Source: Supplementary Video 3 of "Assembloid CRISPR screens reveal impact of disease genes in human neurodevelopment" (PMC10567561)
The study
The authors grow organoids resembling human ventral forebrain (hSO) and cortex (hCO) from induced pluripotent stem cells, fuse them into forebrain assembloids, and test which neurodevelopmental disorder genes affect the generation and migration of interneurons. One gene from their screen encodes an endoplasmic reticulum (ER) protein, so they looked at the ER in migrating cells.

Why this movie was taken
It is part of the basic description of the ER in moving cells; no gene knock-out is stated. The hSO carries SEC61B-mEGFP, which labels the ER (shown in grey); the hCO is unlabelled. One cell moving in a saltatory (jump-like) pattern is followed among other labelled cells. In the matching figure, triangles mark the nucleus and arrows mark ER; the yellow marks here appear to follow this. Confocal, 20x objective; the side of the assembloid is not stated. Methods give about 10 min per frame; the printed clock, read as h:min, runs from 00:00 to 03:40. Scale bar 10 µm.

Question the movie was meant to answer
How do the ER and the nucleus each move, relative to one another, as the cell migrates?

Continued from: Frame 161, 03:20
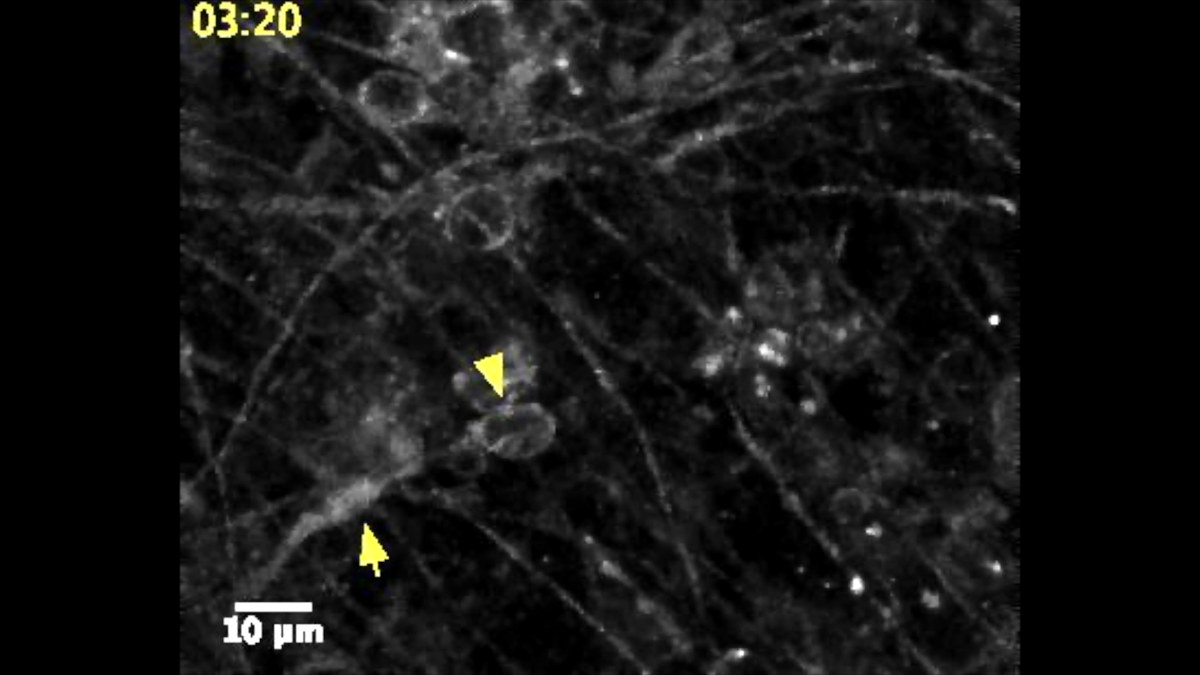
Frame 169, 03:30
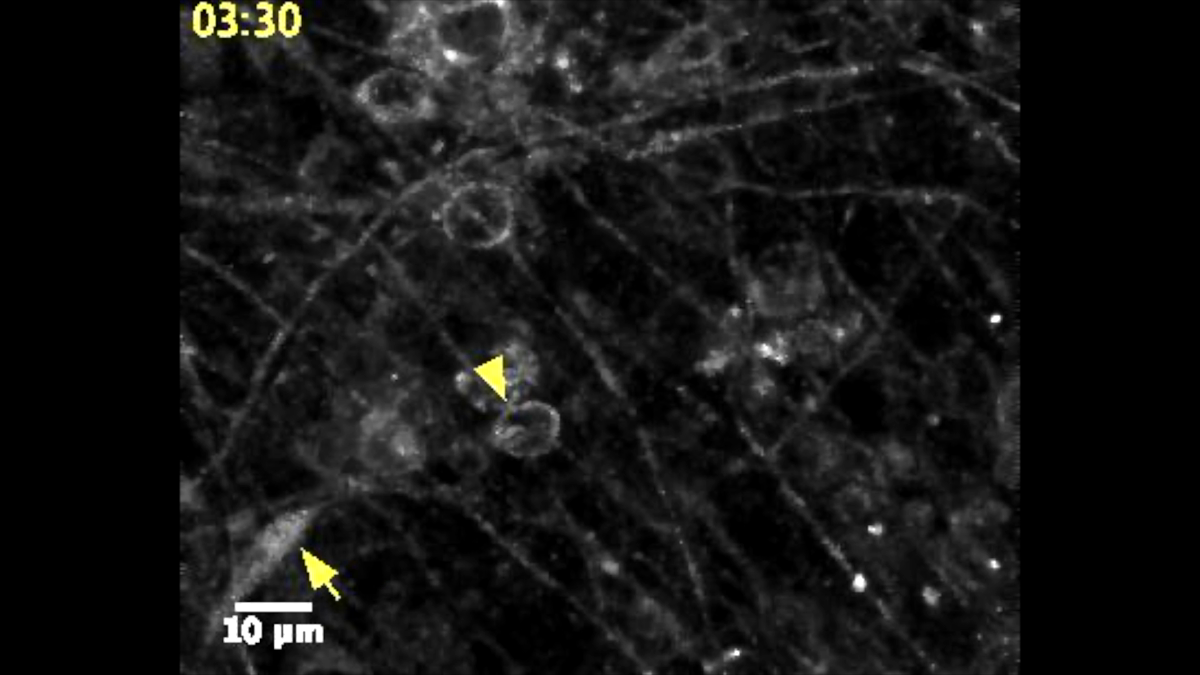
The cell is driving its ER still farther ahead while its nucleus stays behind. In 10 minutes the dense SEC61B bulge (arrow) ran about 12 µm down the leading process, but the nucleus shifted about 1 µm the other way, with the neighbouring round cell nearly still. The gap has grown to about 36-38 µm, beyond the 28-30 µm seen before either earlier jump, so no fixed separation seems to trigger the nucleus.

The ER has also compacted into a spindle, and the path just behind it has cleared. The nucleus has lost the small ER cluster at its front and is rounder, perhaps because forward tension has eased, although rotation or the evident focus change could do the same. A curved bright streak near its front fits an envelope fold.

No labelled link reaches the nucleus. The bulge's thin tail instead seems to meet the shallow neurite, probably by overlap, so continuity is inferred from the preceding movement.

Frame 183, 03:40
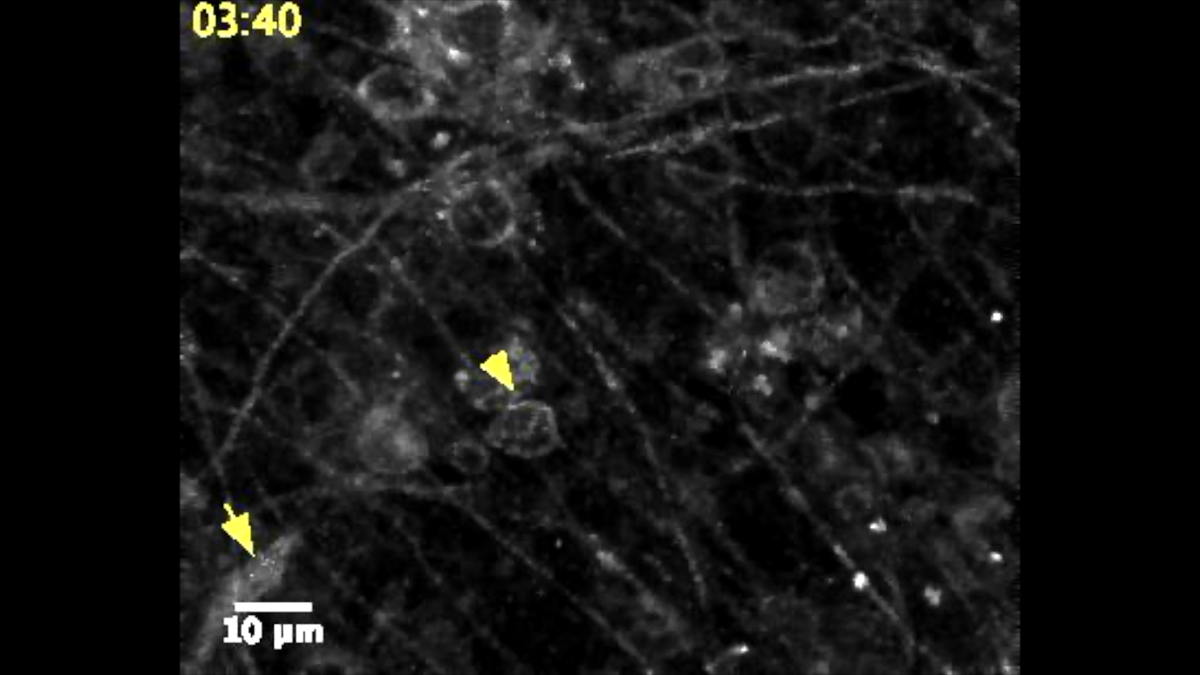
The cell ends the movie still in the ER-first phase of its third step. Its ER bulge (arrow) advanced only about 4-5 µm at its rear end, slower than the roughly 12 µm run before, while the nucleus moved only about 1 µm. The gap is now roughly 40 µm, although the bulge's front is partly hidden by the scale bar.

SEC61B signal in the bulge is dimmer and more diffuse, with small bright puncta. ER may be spreading into the process, but focus also changed. Its tail has separated from the shallow neurite, supporting overlap. No link to the nucleus is visible; the small labelled ring about 7 µm ahead of it has not moved with this cell and so is probably a neighbouring structure, not part of the neck.

The nucleus is more angular, with a mottled interior, perhaps from envelope folding or a different optical plane. No third jump is recorded, but both completed steps show ER advancing in bursts, then the nucleus catching up within 10 minutes. That order fits two-stroke migration but doesn't show that ER pulls the nucleus.

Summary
SEC61B-mEGFP labels ER membrane, including the nuclear envelope, so one marker reports both ER and nucleus. This cell, probably a ventral forebrain-derived interneuron, moves by repeating a two-part cycle. From 00:00 to 01:00 it sent dense ER down its leading process in bursts while the nucleus crept, widening the gap to about 28-29 µm. By 01:10 the nucleus had jumped about 30 µm to where the ER bulge had been. A second cycle began as a modest ER swelling at 01:30 and was clear by 01:40, with ER nearly 30 µm ahead at 02:00 and a roughly 22-23 µm nuclear jump by 02:10. The nucleus then slid back about 6 µm by 02:40, and the cell paused until ER streamed forward again at 03:10, along a different path from the second step's distal process. At 03:40 ER lay roughly 40 µm ahead, without a third jump. In other migrating interneurons, the centrosome can move far ahead of the resting nucleus together with ER and Golgi (PMC4522564), and microtubule pulling and rear actomyosin contraction are thought to move the nucleus (PMC7642122); none of these is visible here. ER may therefore be a driver, a passenger or a support for the advancing cell body.

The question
The ER moves first, in bursts, and the nucleus follows in rapid jumps, so their movements are uncoupled and then rejoined. ER led at 00:10-01:00, 01:30-02:00 and 03:10-03:40; the nucleus caught up at 01:10 and 02:10. The tissue drifted by only about 0.3-0.4 µm per interval, excluding drift as the cause.

The movie answers the order clearly for this cell, with two complete cycles and one incomplete. It answers the mechanics only partly: 10-minute sampling hides each jump, focus changes and a gradual dimming of the tissue affect ER brightness, and the forward ER sometimes lacks a visible link to the nucleus, so its identity is inferred. One cell cannot show how typical this is or whether ER pulls the nucleus, although a control (Cas9-CTL) cell in the study's Supplementary Video 4 also places ER ahead before its nucleus catches up.

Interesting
First, separation alone may not trigger nuclear movement. Jumps followed gaps of about 28-30 µm, yet the nucleus waited at roughly 40 µm. Force or centrosome position could matter more. Confidence is moderate, since the late link is unseen. Imaging ER, centrosome and myosin together in many cells at faster intervals would test this.

Second, the nucleus slid backward after its second jump (02:20-02:40), the ER wedge had shortened by 02:50, and the next ER advance took a new direction. This could be recoil as forward pull relaxes while the leading process is redirected. The slide is fairly secure, but its cause is a guess, and rotation could contribute. Laser-cutting the leading process, or acutely inhibiting myosin, while tracking the nucleus in 3D would help.

Third, the cell sends much of its ER forward while a labelled envelope stays with the nucleus, joined at most by a thin neck. ER may stretch or briefly fragment; confidence in continuity is low to moderate. Photobleaching an ER-lumen marker in the bulge and tracking loss at the nucleus would test it.

